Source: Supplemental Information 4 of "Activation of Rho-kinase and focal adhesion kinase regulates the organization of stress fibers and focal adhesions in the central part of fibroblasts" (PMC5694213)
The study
The author uses cultured mouse fibroblasts lacking FAK (FAK−/−, also p53-null, from an embryo) to ask how FAK and Rho-kinase activity relate to stress fibers and focal adhesions, the sites where cells attach to the substrate. Rho-kinase is blocked with a drug and then allowed to become active again.

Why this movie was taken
FAK−/− fibroblasts on a glass-bottomed dish were given wild-type FAK tagged with red fluorescent protein (RFP-FAK). They were treated with the Rho-kinase inhibitor Y-27632 (10 µM) for 1 h, and the drug was then washed out with fresh medium. The single greyscale channel shows RFP-FAK, a focal adhesion protein, imaged by total internal reflection fluorescence microscopy, which shows only the cell surface next to the glass. The printed clock runs from 0 min (inhibitor-treated state) to 73 min, about 1 min per frame. No scale is given.

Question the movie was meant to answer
In FAK−/− cells given back wild-type FAK, what happens to RFP-FAK-labelled structures, at the cell centre and periphery, once Rho-kinase inhibition is lifted?

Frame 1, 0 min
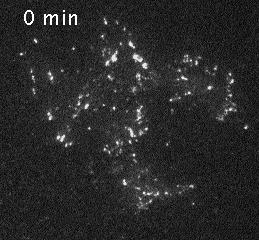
This fibroblast grips the glass through integrin clusters, where talin, paxillin and FAK assemble on the cytoplasmic side and link to actin. FAK is recruited by its C-terminal targeting domain and signals from there, promoting adhesion turnover and tuning Rho activity, so RFP-FAK here both marks the adhesions and restores the missing kinase. Rho-kinase normally keeps myosin II active, by phosphorylating its light chain and restraining the phosphatase. The resulting pull bundles actin into stress fibers and enlarges the adhesions at their ends. Y-27632 competes with ATP reversibly, so washout should let tension return within minutes, testing how FAK-containing adhesions respond in the centre and at the edge.

At the start the cell is in its low-tension state, yet it is still attached: RFP-FAK sits in small dots and short patches, some strung in broken arcs that probably trace the margins of protrusions, others scattered through the interior. Few are elongated and they share no common axis, as expected if few stress fibers are pulling on them, though actin is not labelled. A few larger, brighter patches may be adhesions that survived the drug or clusters of small ones. The cell outline is invisible, so centre and periphery can only be inferred from this pattern.

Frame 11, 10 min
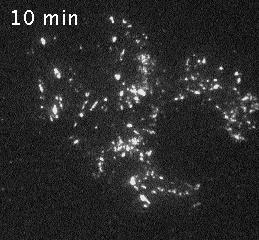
Adhesions reorganize within 10 min of washout, as expected if Rho-kinase is switching myosin back on. Most striking is the centre, which gains sites: RFP-FAK gathers into a dense cluster in the lower centre from 7-8 min, and its signal there is about four times the 2-5 min level by 10 min. An upper cluster, bright from 2-3 min, breaks into separate dots by 10 min, so these look like unstable assemblies rather than mature adhesions. Toward the cell's left side, a few interior dots lengthen by about 7-8 min into short, roughly parallel streaks, and neighbouring edge patches thicken. That suggests adhesions growing along newly tensed actin bundles, though neither actin nor force is visible. Brightening across the whole cell between 5 and 8 min may partly be a focus shift, but that would not create streaks or new sites.

Remodelling is uneven: a lower-left edge group shrinks to one main patch, while the right-hand protrusion gains many small adhesions beyond its earlier margin, so spreading continues there, probably driven by Rac and Arp2/3 actin assembly. Between 1 and 2 min the whole pattern changes as much as in about five ordinary minutes, so recording was probably paused there, perhaps for the medium change.

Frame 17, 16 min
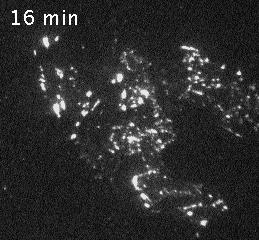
The cell is redistributing its grip: one protrusion withdraws while others advance. At the top, RFP-FAK is lost first from the outermost adhesions, gone by about 14 min, then from the cluster below, which thins to a faint loop. That tip-inward order suggests retraction as contractility returns, with adhesions disassembling or pulled off, though local lifting from the glass would look similar. It also supports the earlier view that the upper cluster was unstable.

Meanwhile, small new adhesions push the right margin of the central region outward from about 12 min, and others appear beyond the lower-right extension from 13 min. Such dots resemble nascent adhesions behind an advancing lamellipodium, so recovering Rho-kinase has not stopped spreading. The far-right protrusion, however, now dims and loses many sites.

Left-side adhesions enlarge, and a bright streak forms at the upper-right edge by 15-16 min, consistent with maturation under tension. Central adhesions persist, several as compact, thicker patches.

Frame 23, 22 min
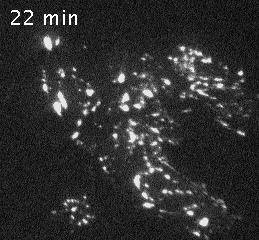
Adhesions now shift from many small sites to fewer, larger, aligned ones, the clearest sign so far that tension is returning: neighbouring adhesions are oriented little better than chance at 18-19 min but share a slant by 21-22 min. In the lower centre, the crowd of RFP-FAK dots thins by 19 min, then survivors to its right thicken into short slanted streaks by 20-22 min while a dense cluster regathers beside them. Loss there is thus followed at once by new assembly. One adhesion between the centre and the upper-right group grows from a faint dot at 17 min into an oblong patch. Force on talin probably exposes vinculin-binding sites and stabilises loaded adhesions, while unloaded ones disassemble.

The right margin of the centre advances until about 20 min, then its faint dots give way to streaks, so protrusion appears to yield to contraction there. The far-right protrusion loses its outermost sites as those behind it align, consistent with retraction. Left-side adhesions enlarge further.

At lower left, a single dot at 17 min becomes an isolated ring of dots by 19 min, dims at 20-21 min and brightens again at 22 min, probably a protrusion newly touching the glass, from this cell or a neighbour.

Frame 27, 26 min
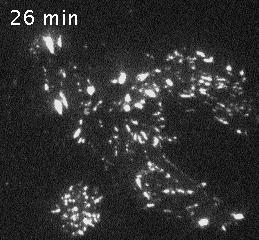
The lower-left patch is now spreading evenly outward: by 24-26 min its ring of dots has become a wider disc filled with adhesions, and some at the rim have lengthened along its radius, as if pulled inward. No adhesions link it to the main cell. This symmetry favours a separate cell settling and spreading over a local protrusion, though a rounded lobe of this cell remains possible.

In the lower centre, the regathered crowd of RFP-FAK dots peaks at 23 min, then resolves by 25-26 min into fewer, nearly parallel streaks. This second cycle of crowding and thinning suggests rounds of new assembly followed by selection of loaded adhesions, probably as myosin tension recovers. The upper-right dot cluster likewise dissolves by 25 min while a streak below it lengthens, and a new oblong patch grows in the upper centre.

The dots joining centre and lower-right extension fade by 26 min, yet a new adhesion thickens at that extension's outer end from 24 min, so its tip still gains anchorage as its base loosens.

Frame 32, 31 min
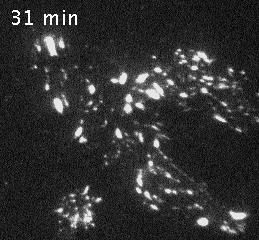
Consolidation now outpaces new assembly in the centre, as expected if myosin tension keeps rising. In the lower centre, RFP-FAK leaves the many small sites and the dotted right margin mainly over 27-29 min, while one adhesion on the left of this group thickens from 29 min and a few slanted streaks persist. In the upper centre, an adhesion lengthens beside the large oblong patch from 28 min, and both enlarge. Central adhesions are thus still being selected and strengthened, not cleared.

The lower-left patch stops spreading: its lower rim withdraws after 28 min, and dots gather into fewer, dense clusters with short radial streaks by 31 min. This suggests contraction replacing protrusion, although partial lifting from the glass is possible.

A thin RFP-FAK line along the concave margin still links the centre to the lower-right extension, probably marking a taut edge, so its base has not detached. The outermost adhesion there enlarges while small sites form beside it, indicating continued local protrusion.

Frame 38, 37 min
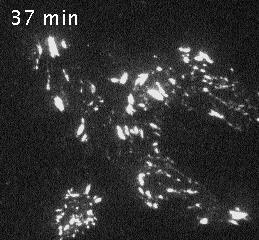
Adhesion growth in the lower centre now builds an ordered row, as expected if recovering tension acts along parallel actin bundles. From 33 min a new adhesion forms beside the enlarging one on the left of this group. RFP-FAK then fills the gap to its neighbour by 34-35 min, and by 36-37 min the row reads as several short streaks sharing one slant; focus sharpens at 36 min, so some of that apparent splitting is optical. Scattered dots just below fade, so this margin probably draws in towards the row. The large upper-central adhesions persist. The one between them and the upper-right group dims to a little over half by 34-35 min but is bright again by 36-37 min in the same place, so it has survived; defocus probably explains much of the dip.

On the left side, small dots become thin, aligned streaks. At the right, a streak slides slightly inward as sites beyond it dim, consistent with continuing retraction.

The lower-left patch has resumed spreading since 33 min, adding adhesions along its lower rim, so its earlier withdrawal was a pause rather than a lasting switch to contraction. From 35 min, however, RFP-FAK thins in its interior.

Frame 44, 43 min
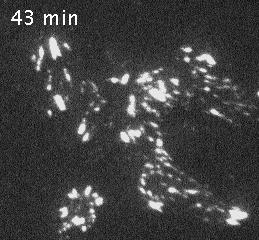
The cells keep concentrating their grip into fewer, larger adhesions, most clearly in the lower-left patch. Its interior dots are nearly gone by 38-39 min and its lower rim withdraws over 38-40 min, while rim clusters enlarge, leaving by 43 min a ring around a nearly empty middle. Contraction probably gathers or stabilises loaded adhesions at the rim as unloaded central ones disassemble, although a middle lifted from the glass would look similar. Its spreading after 33 min was therefore another transient phase.

In the main cell's centre, adhesions persist. The leftmost member of the lower-central row shortens by 41 min, and blur at 43 min merges the rest, while the large upper-central adhesion grows and short streaks form below it from 40 min. From 38 min, new adhesions fill the concave margin towards the lower-right extension and thicken by 42-43 min, re-anchoring its base. Two adhesions at the loop's lower tip merge by 39 min and enlarge; the isolated one near the extension's outer end dissolves by about 41 min as the outermost grows, suggesting selection continues there too.

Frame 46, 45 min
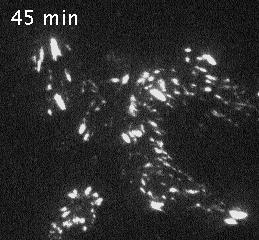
Selection among adhesions continues: loaded ones persist while weaker neighbours lose RFP-FAK. The large upper-central adhesion keeps its oblong shape, but the short streaks below it fade over 43-45 min, and the long adhesion to their left dims and frays. In the far-right protrusion, the innermost streak, which had outlasted the sites beyond it, fades steadily without sliding. It is therefore probably disassembling in place rather than being dragged inward, perhaps through FAK-driven turnover; in other FAK-null fibroblasts, FAK without kinase activity stays up to twice as long in adhesions as wild-type FAK (PMC3430618).

Sharper focus shows the lower-central row still to be several parallel streaks. At the lower-right extension's outer end, the smaller adhesion beside the main anchor keeps thickening, so the extension now holds on by two elongated adhesions. A straighter, longer RFP-FAK line follows the concave margin towards them, consistent with a taut edge.

The lower-left patch pushes out again on one side: small dots appear beyond its lower-left rim by 45 min, resembling nascent adhesions under a local protrusion, while its middle stays sparse.

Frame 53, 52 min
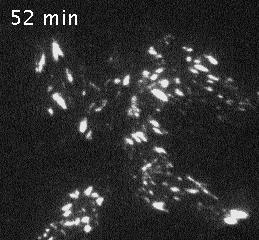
The cell pushes out a new upper edge: between its lost upper protrusion and the upper-right group, new adhesions appear at 50 min, one thickens by 52 min, and a faint arc of dots forms beyond. No RFP-FAK returns to the tip vacated by about 16 min, so this is a fresh protrusion beside the old one rather than its recovery. Renewed Rac-driven actin assembly probably now coexists with contraction.

Beside the lower centre, the crowd of dots clears by 47-48 min, leaving three stout, similarly slanted adhesions, as expected if tension favours loaded sites. In the row next to them, the leftmost adhesion shrinks while its neighbours enlarge, so size does not guarantee survival. The long central adhesion frays further, but the oblong one persists.

The RFP-FAK line along the concave margin breaks up by 48 min, then a straighter one forms farther outward at 50 min, probably as the edge is re-tensed between strengthened anchors.

The lower-left patch keeps extending outward in a narrow trail of dots, while its rim clusters thicken.

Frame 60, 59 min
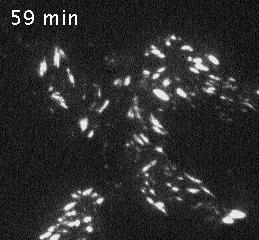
RFP-FAK adhesions are becoming straighter and more elongated, as expected if recovering tension pulls them into line with actin bundles. On the interior side of the left group, a faint curved array straightens into one streak by 56-57 min and persists. Sharper focus from 55-56 min exaggerates the thinning elsewhere, but not this lasting change.

The upper-left adhesions shift inward steadily from about 52-53 min, while their lower neighbour holds its place. That suggests tension overcoming their grip, or loss at the outer end with regrowth behind. The large adhesion below them frays, so even mature sites are being dismantled.

The upper edge keeps its new ground: the faint dots become distinct adhesions by 56-59 min and a streak lengthens behind them, suggesting maturation. In the centre, the oblong adhesion persists and one to its right enlarges, while the leftmost of the lower row breaks into dots. The centre is still remodelled, not cleared.

In the lower-left patch, the trail of dots thickens into stout streaks, suggesting its protrusion is now anchored and pulling.

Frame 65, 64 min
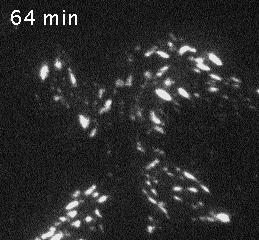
The cell's lower centre is now losing grip rather than just reshuffling it. The slanted row there fades from 60 min to a faint remnant, as do the frayed adhesion above it and the single one below, while the large upper-central adhesions persist. FAK-driven turnover or loss of load could explain such fading with little movement.

At the edges, the outermost lower-right anchor, nearly still until about 60 min, loses its outer lobe and ends farther inward with a thin tail, and the streaks along the concave margin also lie farther in. Two left adhesions shrink to dots, and the upper edge loses its outermost sites as one behind them thickens. This tip-first loss suggests retraction, probably as myosin pull exceeds local grip. Most of it falls in the single step from 63 to 64 min, but every region, including the separate lower-left patch, changes then as much as in several ordinary minutes. A pause in recording is likelier than a sudden, synchronous retraction, so its speed cannot be judged.

Protrusion has not stopped: a new adhesion is present beyond the loop's lower tip at 64 min, while the tip's own adhesion thins.

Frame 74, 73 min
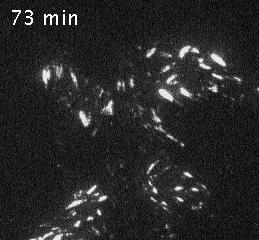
The lower-right extension now retracts outright. Its outermost anchor slides inward as a block over 64-70 min, dimming from about 68 min, and is gone by 72 min. Inward sliding before loss suggests that myosin pull exceeded its grip and the adhesion then disassembled or lifted off; its neighbour on the concave margin dims by 73 min. The adhesion that appeared below the loop's tip at 64 min also fades by 70 min, so that protrusion failed. The upper edge loses its outermost dots again.

Gain and loss still coexist. From 67 min, RFP-FAK extends outward from below the upper centre in a thin, straight row, probably adhesions along a newly anchored, tensed edge. Sharper focus from 72 min shows several left-hand patches to be bundles of fine parallel streaks.

The lower-central remnants vanish, but the large upper-central adhesions endure. At 73 min the cell holds fewer adhesions than at the start, and these are more elongated and better aligned with their neighbours, mostly around the margins. That is what recovering tension should produce, though tension is not measured, and the centre has emptied only in part.

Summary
Fibroblasts grip the glass through integrin adhesions, which FAK joins and helps turn over. Rho-kinase keeps myosin II pulling on the actin attached to them. At 0 min, with Rho-kinase inhibited, RFP-FAK sits in small, unaligned dots and patches. After washout, streaks appear by 7-8 min while RFP-FAK gathers in the centre, reaching about six times its early level in the lower centre by 14 min. By 22 min many adhesions are larger and aligned with their neighbours, as expected if tension is returning. Protrusion continues meanwhile: the right central margin advances until about 20 min; the upper protrusion is lost by 16 min, and a new edge forms beside its site from 50 min. From 23 to 59 min, new sites repeatedly form and a few enlarge while neighbours disappear, probably because loaded adhesions are stabilised and FAK-dependent turnover removes others; in other FAK-null fibroblasts, FAK needs its kinase activity for normal turnover (PMC3430618). From 60 min the lower centre loses its adhesions, and the lower-right anchor slides inward and vanishes by 72 min. At 73 min, fewer, straighter adhesions remain, mostly around the apparent margins. Force, actin and kinase activity were not measured, so the mechanism is inferred. The pattern jumps by several minutes' worth of change at 1-2 and 63-64 min, so recording probably paused there.

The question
In this cell, lifting Rho-kinase inhibition is followed by RFP-FAK adhesions assembling and enlarging in the centre as well as at the periphery. In the centre, dots crowd in at 8-14 min and again by 23 min, then resolve into patches and a slanted row (25-37 min). The upper-central adhesions enlarge until about 43 min and last to the end, whereas the lower-central ones fade from 60 min and are gone by 73 min. At the periphery, small dots become larger, elongated, aligned adhesions (0, 22 and 37 min), and individual sites continue to form, shift and disappear. The invisible outline makes "centre" uncertain. In HeLa cells under the same drug, central adhesions persist with little FAK (PMC3767655), so part of the central gain could be FAK joining adhesions already there. The study's Fig. 3 recording, whose cell and label I could not confirm, keeps adhesions in a marginal ring around an empty centre for 75 min. Without matched FAK−/− cells or an unwashed control, this recording alone cannot attribute the changes to FAK or Rho-kinase.

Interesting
1. The lower-left patch, probably a separate cell, appears at 17-18 min, alternately spreads and withdraws, loses its interior adhesions over 35-39 min, becomes a ring by 43 min, then develops aligned streaks along one extension by 73 min. Alternating protrusion and contraction may precede its polarisation. I am fairly sure of the pattern but not the cause. A membrane marker with Rac and RhoA sensors would test it.

2. Adhesions are lost in two ways: the lower-right anchor slides far inward before vanishing (about 60-72 min), whereas the lower-central row fades with little movement. This could separate force-driven release from biochemical disassembly. My confidence is moderate, since local lifting could mimic fading and the jump at 63-64 min hides part of both. Traction-force microscopy, interference reflection imaging and FAK inhibition could distinguish them.

3. The large upper-central adhesion persists while it shifts gradually in the same direction as the upper-right group, and about as far (36-73 min). The lower-right anchor and a lower-left rim adhesion barely move over 31-58 min, arguing against simple stage drift then. These adhesions might treadmill, assembling at one end and disassembling at the other, or slide together as this part of the cell advances. This is tentative; fiducial beads and photobleached marks on RFP-FAK and paxillin would separate treadmilling from sliding.

